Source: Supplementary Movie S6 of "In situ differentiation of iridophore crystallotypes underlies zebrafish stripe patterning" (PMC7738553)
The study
The adult zebrafish has dark stripes alternating with light interstripes. Both contain iridophores, reflective pigment cells that hold guanine crystals. The authors follow these cells in living fish and in skin tissue to ask how they come to occupy the different parts of the pattern.

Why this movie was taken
Other recordings in the study covered only the middle of the flank and lasted hours. Here a single fish, described as typical, was briefly anaesthetised and imaged about once a day over several weeks as the adult pattern formed, to cover the whole flank. The fish carries pnp4a:mem-Cherry, a membrane-targeted red fluorescent protein that is high in iridophores. The frames are grey-scale and appear to be inverted, so that dark means more signal (inferred from the frames, not stated for this movie). There is one panel, a long side view, with anterior probably to the left. Images were rescaled and aligned to control for growth, so real size increase is not visible. No clock or scale bar is seen in the first and last frames.

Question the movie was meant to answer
Where and when do labelled cells appear along the flank, and how do their distribution and packing change over time?

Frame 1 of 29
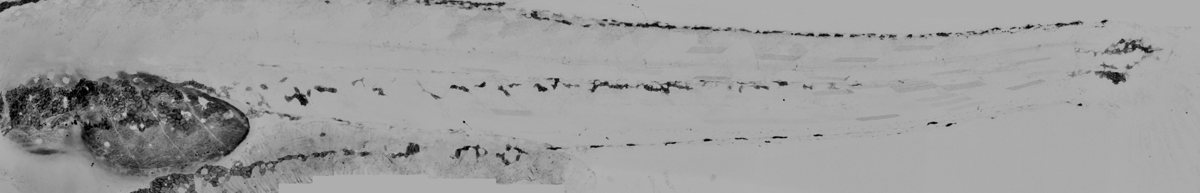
The fish is still close to its larval arrangement, with the flank skin almost empty of strongly labelled cells before adult stripes form. Iridophores are neural crest derivatives that stack guanine crystals into reflectors; pnp4a encodes an enzyme of the purine pathway that supplies guanine, so strong membrane-Cherry marks probable iridophores but does not show the crystals themselves. In adult zebrafish skin, they pack densely in interstripes and lie looser in stripes, and they exchange signals with melanophores and xanthophores that shape the pattern. Daily imaging can show whether stripe populations arise locally or spread from the interstripe, although cells may move unseen between sessions.

Here, labelled cells line the dorsal and ventral margins, cluster at the tail base and cover the organ behind the head, probably the gas bladder and its lining. Across the top of that organ they already tile tightly; these may be the front end of the interstripe in the overlying skin or deeper lining cells, which one side view cannot separate. A broken row follows the horizontal myoseptum, where the first interstripe usually forms. It is fuller in the mid-trunk and thins toward the tail. Close up, some midline cells are compact while others extend long, thin processes, suggesting cells that are migrating or not yet settled, though one frame cannot show movement. Between these rows, the prospective stripe regions hold only faint traces, so no stripe population is visible yet.

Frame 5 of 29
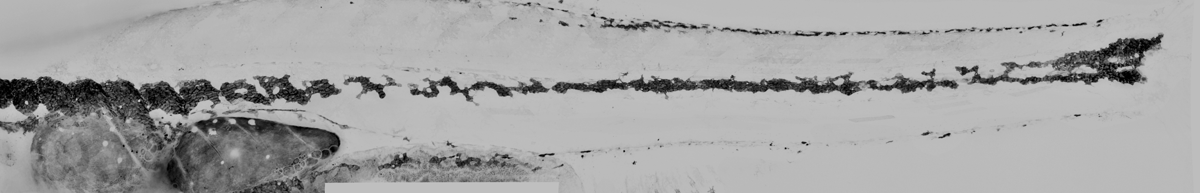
Iridophores are building the first interstripe along the horizontal myoseptum. Over about four days, the broken midline row thickens into a nearly continuous, densely packed band. Many original clumps enlarge in place and merge with their neighbours, which fits local proliferation plus differentiation of new cells; daily imaging cannot separate these. In other work, adult iridophores derive from stem cells at the segmental dorsal root ganglia, emerge in the skin along the horizontal myoseptum and proliferate there (PMC4853480). The late-filling posterior gap closes from both sides, as the trunk band lengthens tailward and labelled cells extend forward from the tail-base cluster. Gaps persist in the anterior trunk, so filling is not a simple head-to-tail wave.

Behind the head, the tightly packed cells resolve into a segmentally notched band that is distinct from the two gas-bladder chambers below it, so the band lies in the body wall or overlying skin rather than on the organ. The prospective stripes remain almost empty, showing that dense interstripe packing precedes an obvious stripe population.

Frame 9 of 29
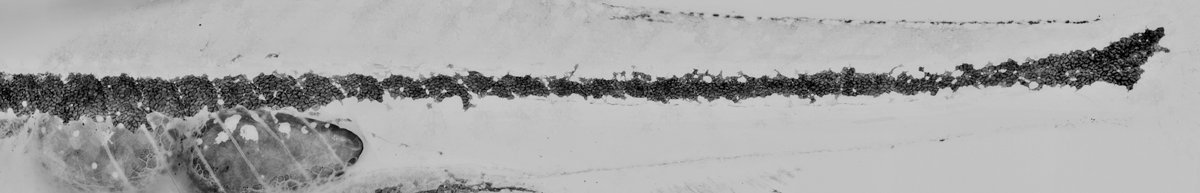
Iridophores complete the first interstripe as a continuous, tightly tiled sheet. The remaining trunk clumps broaden day by day and meet, leaving narrow clefts, and the two arms at the tail base fill in and fuse. Neighbouring cells now abut along membrane-Cherry-outlined borders. Expansion from existing clumps, rather than arrival of a separate moving front, fits local proliferation with added differentiation, although divisions are not resolved. As gaps close, the band also widens, roughly doubling in the mid-trunk. Its edges stay fairly sharp, with only short processes, so the cells are probably held together by adhesion and local cues.

A few faint labelled cells appear just dorsal to the anterior band, perhaps early stripe cells, but their origin is unresolved. Meanwhile, the ventral larval row fades almost to background, through cell loss, lower expression or thicker overlying tissue. The dorsal larval row also dims but stays an unbroken line of cells, so exposure or focus could explain its change; it lies farther from the midline band as the flank deepens. Over the gas bladder, branched pale patches spread and then round up, probably melanophores masking fluorescence as their pigment disperses and aggregates, rather than lost labelled tissue.

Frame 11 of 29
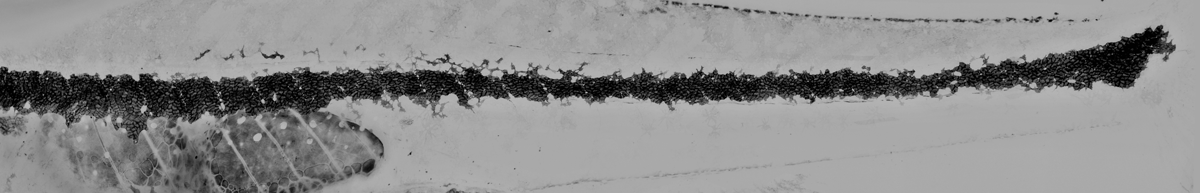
Labelled cells are now appearing outside the interstripe, probably the first iridophores of the dorsal stripe region. Above the gas bladder, the two or three isolated cells barely increase over the first day, then become a broken row of branched cells by the next. Clear skin separates most of them from the band, and no trail of cells connects the two. This fits local progenitors switching on pnp4a where they sit, but daily sampling could miss migration from the interstripe or dim cells brightening. Just behind the bladder, a lacy fringe of cells touches the dorsal edge, with a sparser one ventrally, so their origin is more ambiguous.

Within the interstripe, iridophores keep closing the remaining clefts and stay tightly tiled, so the new looseness is confined to the edges and beyond. Its darker signal partly reflects exposure, since the background darkens too. The dorsal larval row reads more distinctly than two days ago, so its dimming was probably exposure or focus rather than loss of cells.

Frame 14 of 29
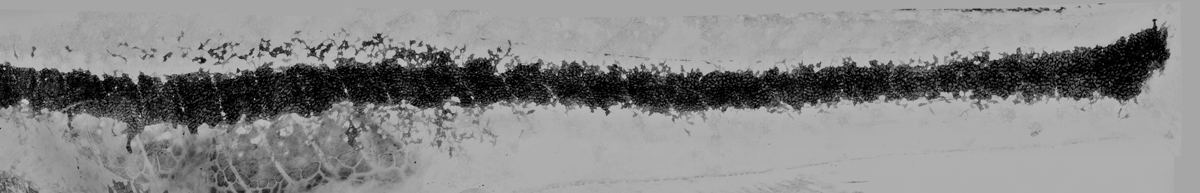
Iridophores are now populating both prospective stripes as loose networks, while the interstripe between them stays tightly tiled. Dorsally, the broken row above the gas bladder gains cells each day, becomes several cells deep and extends both forward and a little tailward. Ventrally, the sparse fringe behind the bladder first sends out branched tongues, then becomes a wide, lacy patch within the last day. Many dorsal cells still lie across clear skin from the band, so local differentiation remains likely there. Elsewhere the lattice touches the interstripe, where an earlier model has edge cells loosening and spreading into the stripe (PMC4446668); daily sampling cannot exclude that. The ventral burst probably includes dim cells brightening. Rounded gaps in both networks may hold melanophores, which are unlabelled here.

The interstripe also widens along its whole length, by about a quarter over the bladder and by a third to a half or more behind it, probably through proliferation and recruitment at its edges. Most of this falls within a single interval, so uneven timing or rescaling may exaggerate the step. The skin beside the posterior band has almost no detached cells, so stripe iridophores lag behind those of the mid-trunk.

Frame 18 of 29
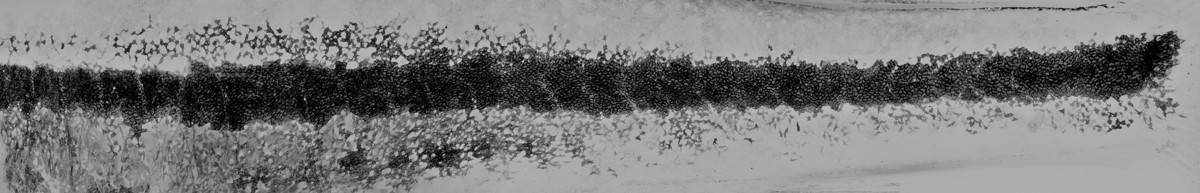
Iridophores are now turning the ventral stripe region into a continuous network, and packing tightly at its far edge, probably the start of the next interstripe. Behind the gas bladder, the lattice first reaches ventrally with branched cells, then its gaps shrink as cells are added. By the last day, compact patches lie at a distance from the first interstripe, with looser, paler cells between. Dense packing therefore arises separately rather than by widening of the original band, probably through local differentiation and proliferation under local cues, although daily sampling could miss migration or cells tightening together. Branched cells also spread over the bladder and veil it; the streaky signal among them may include deeper cells of the body-cavity lining.

Farther back, scattered ventral cells appear along most of the flank. A cluster below the tail base forms before the intervening skin fills, which argues against a single head-to-tail wave. The dorsal network thickens and extends tailward more slowly, and the clear strip separating its anterior part from the interstripe persists. The interstripe itself keeps widening by about a quarter to two fifths, while staying tightly tiled, so growth continues there as well as in the flanking regions.

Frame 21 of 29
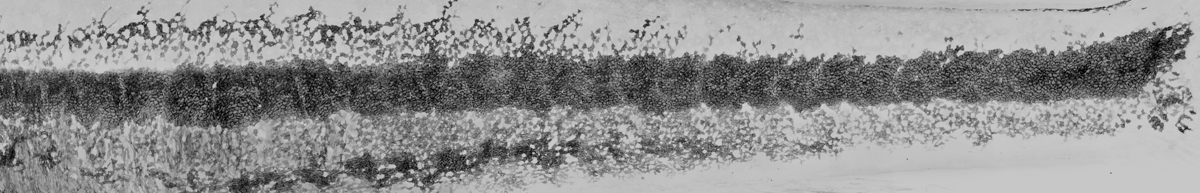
Iridophores are filling the ventral stripe along nearly the whole flank, while the next interstripe forms at its far edge. In the mid-trunk, isolated branched cells become an open lattice within a day and a nearly continuous sheet over the next two, mostly by gaps filling between existing cells. Compact patches behind the bladder enlarge and begin to join, and new ones appear farther tailward. Paler, looser cells still separate them from the sharp-edged first interstripe. This pattern fits local differentiation and proliferation, with cells packing according to local cues, although daily sampling cannot exclude migration. The remaining rounded gaps may hold unlabelled melanophores.

Dorsally, the outer cells gather into thicker cords, perhaps an early dorsal interstripe, and sparse cells extend tailward. Small cells now dot the formerly clear strip beside the anterior band, so that separation is closing. The first interstripe has almost stopped widening in the trunk and still gains a little width only toward the tail; its paler signal in the last frame may reflect exposure rather than cell loss.

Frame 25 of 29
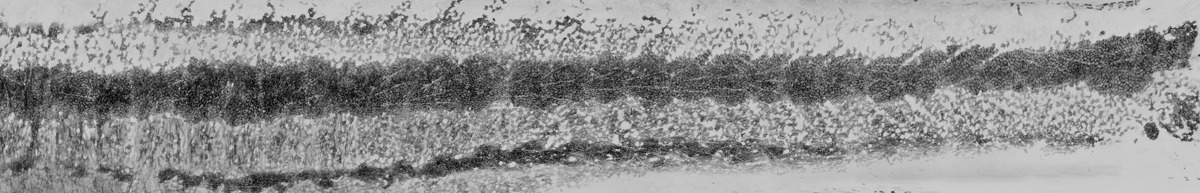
Iridophores are consolidating the ventral interstripe into a narrow, nearly continuous band. Its mid-trunk patches join over the first two days, then compact clusters appear farther tailward within the existing lattice, so loose stripe cover precedes tight packing there too. At the tail-fin base, a loose group of cells closes up into a solid oval cluster, the same change on a small scale. This fits tightening of resident cells with local proliferation, although recruitment remains possible. Beyond the band, loose cells continue into the next ventral stripe region.

Dorsally, the outer anterior cords begin joining into a matching band, and isolated cells spread tailward, still lagging the ventral side. Small cells now span much of the formerly clear strip.

The first interstripe stops widening and narrows by about a fifth in the posterior trunk, mostly as its ventral edge withdraws and grows ragged beside separate cells. Because growth is scaled out, the sheet may simply be lagging body growth, or its edge cells may be loosening into the stripe. Persistent oblique pale lines now cross it, possibly developing scale margins, nerves or vessels displacing or covering iridophores; in other work, the first scales form on the caudal peduncle and near the horizontal myoseptum (PMC6072442).

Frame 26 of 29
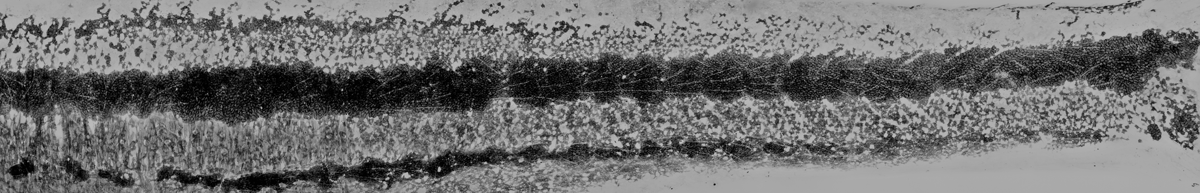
Iridophores largely hold their arrangement over this day: a tightly tiled first interstripe, looser cover in both stripes, and a narrow ventral interstripe. The sharp rise in membrane-Cherry signal is mostly exposure, since the background darkens too, so it is not evidence of a surge in pnp4a expression or cell number.

The compact clumps at the anterior end of the ventral interstripe stand out more clearly, but they were already present, and against their surroundings they are hardly denser than the day before. They have not yet joined the continuous band behind them, so that band is still completing at its front end. Toward the tail, scattered cells in the dorsal stripe probably become a little more numerous.

Between the two interstripes, the stripe iridophores remain paler and gapped, probably because they are thinner, looser or express less reporter. Irregular pale gaps near the first interstripe's ventral edge change outline, perhaps as unlabelled melanophores spread pigment over them. The oblique lines persist farther back, favouring stable anatomy such as scale margins over transient clefts between cells.

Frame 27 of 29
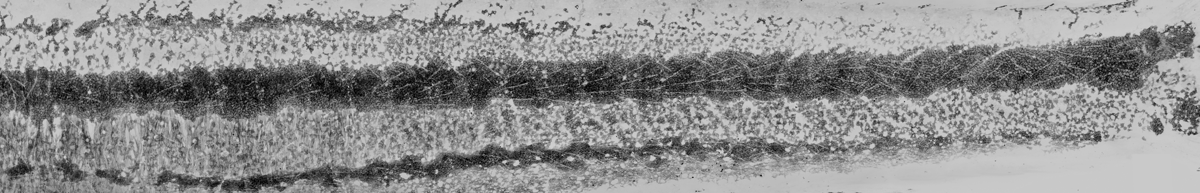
Iridophores keep the overall layout over this day, while loose cells near the tail base rearrange locally and the first interstripe narrows. Near the tail, separate cells now partly encircle clear spaces, one beside the tail end of the first interstripe and a smaller one farther forward. Unlabelled melanophores may occupy these spaces, with iridophores shifting around them or being masked by spread pigment; scale or skin structures could produce similar gaps. Individual cells cannot be matched reliably across a day, so movement, new differentiation and loss remain unresolved.

The nearby oval cluster and the larger patch at the fin base stay tightly packed, so cohesive groups hold their place better than the scattered cells around them. Over the bladder region the first interstripe is about a tenth narrower, while its posterior part keeps its width. Growth is scaled out, so the sheet may be lagging the body, or edge cells may be loosening; lower contrast could add to the effect. The anterior ventral clumps remain incompletely joined. Membrane-Cherry signal falls as the background lightens, supporting exposure rather than expression as the cause of the previous day's rise.

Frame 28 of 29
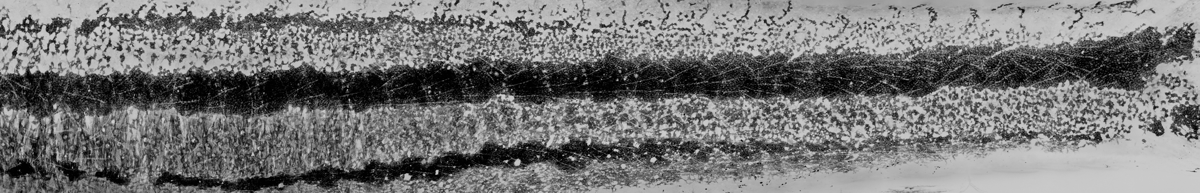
Iridophores and other labelled structures are still being added dorsally while the rest of the pattern holds. Toward the tail, the dorsal stripe changes from scattered cells to a fuller, even cover, and the anterior dorsal interstripe reads as a longer, denser band. Stronger contrast across the flank makes both look more abrupt, but cells now occupy posterior skin that was nearly empty a few days ago. Along the dorsal margin, regularly spaced labelled arcs run from the tail into the mid-trunk, where only a few had been visible. Their even spacing suggests iridophores on or beside developing scales.

The first interstripe changes little in width and stays tightly tiled, and the anterior ventral clumps remain separated by looser cells. Wedge-shaped gaps persist just below the anterior interstripe, with only modest changes in outline. Lasting gaps fit unlabelled melanophores occupying or masking this edge, but they could also be skin with few iridophores. Below them, the anterior signal is drawn out dorsoventrally, unlike the rounded cells near the tail; these may be stretched stripe iridophores, with deeper cells of the body-cavity lining contributing.

Fine pale lines cross from the dense sheet into the loose stripe, so at least those are not cell borders; nerves, vessels or scale structures are likelier.

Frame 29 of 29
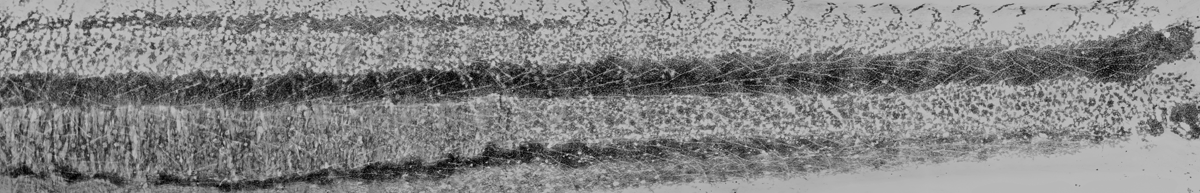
Iridophores end the series with the layout in place: a tightly tiled first interstripe, looser cells in both flanking stripes, and narrower secondary interstripes at their far edges, the dorsal one now a nearly continuous band in the anterior trunk. Membrane-Cherry signal drops across all regions together and cell outlines soften, which fits weaker exposure, focus or thicker overlying tissue better than loss of expression. The first interstripe is narrower along the whole flank, by about a tenth toward the tail and a quarter near the bladder. Faded edges may account for part of this, but blur alone would not narrow it. The sheet may be lagging body growth, which is scaled out, or giving up edge cells to the stripes.

Long oblique lines now cross the sheet and intersect, with faint arcs continuing into the dorsal stripe, and the row of labelled arcs along the dorsal margin becomes more complete. Overlapping scale margins are the likeliest source; in other work, scales are added in rows from the midline outward and overlap their neighbours as they grow (PMC6072442). Dim cells in the anterior dorsal stripe could be newly differentiating or simply veiled by that tissue. The anterior ventral clumps look less separate, but blur prevents calling them joined.

Across the series, stripe cells and secondary interstripes often arose apart from the first band, favouring local differentiation and packing, though daily sampling cannot exclude migration.

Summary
Iridophores reflect light with stacked guanine crystals, and here membrane-Cherry driven by pnp4a marks probable iridophores rather than the crystals. The colour pattern depends partly on how these cells pack: tightly in interstripes, loosely in stripes. Times assume about one frame per day.

At day 0 (frame 1), labelled cells form larval rows, a tail-base cluster and broken midline clumps, with a tightly tiled patch over the gas bladder. By about day 4 the clumps have enlarged and merged, and by day 8 they form a continuous, tiled first interstripe, which keeps widening until about days 17–20. By day 10 (frame 11), isolated cells have become a broken row dorsal to it. By day 13 loose networks flank it on both sides, and by day 17 compact patches form at the far ventral edge. By day 20 (frame 21) the ventral stripe is covered along nearly the whole flank. The ventral interstripe consolidates by days 24–25. The layout then holds, but it is not static: to day 28 the posterior dorsal stripe fills, the dorsal interstripe joins up, and the first interstripe narrows relative to body length. Local proliferation and differentiation fit this growth, but were not observed directly.

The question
The movie clearly answers where and when labelled cells become detectable, to about a day, in one fish. They occupy the midline first (frames 1–9), then scattered sites dorsally and ventrally (frames 11–14), and finally both stripe regions and secondary interstripes (frames 18–29). Packing becomes dense in the first interstripe and stays there; stripe cells remain looser, and dense ventral packing arises within an existing lattice (frames 18–25).

It only partly answers how cells reach these places. Detached cells in frame 11 and separate ventral patches in frame 18 favour local differentiation. An earlier model has dense cells loosening at the interstripe edge, crossing the stripe and packing again (PMC4446668), and daily sampling cannot exclude some of this. Late changes in signal strength mostly track exposure.

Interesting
1. The ventral side matures ahead of the dorsal side, although detached dorsal cells appear first. By frame 26 the ventral interstripe is long and nearly continuous, while its dorsal counterpart is shorter and patchy. A second fish in the same study (Movie S7) shows the same order. Progenitor supply or local cues may differ. I am fairly confident of the lag, but not of its cause. Clonal labelling and division counts on both sides could test it.

2. The first interstripe widens until about frames 18–21, then narrows by roughly a fifth by frame 28 and further in frame 29. Because images are scaled for growth, the sheet may be lagging the body or losing edge cells to the stripes. Confidence is moderate for the relative narrowing, which Movie S7 also shows late, and low for the cause. Unscaled images and tracking of edge cells would separate these.

3. Loose cells appear below the tail base by frame 17, ahead of the skin just in front of them, and one group there tightens into an oval cluster between frames 21 and 25. The fin base may supply progenitors or promote packing. Confidence is moderate for the pattern and low for the mechanism. Photoconverting or ablating these cells would show whether they seed neighbouring skin.

4. Late oblique lines cross the first interstripe, and labelled arcs at the dorsal margin grow from a few near the tail (frames 25–26) to a regular row (frames 28–29). Growing scales may veil or reposition iridophores, or carry their own. Confidence is moderate. Imaging in depth with scale and nerve markers, and in scaleless mutants, could test this.

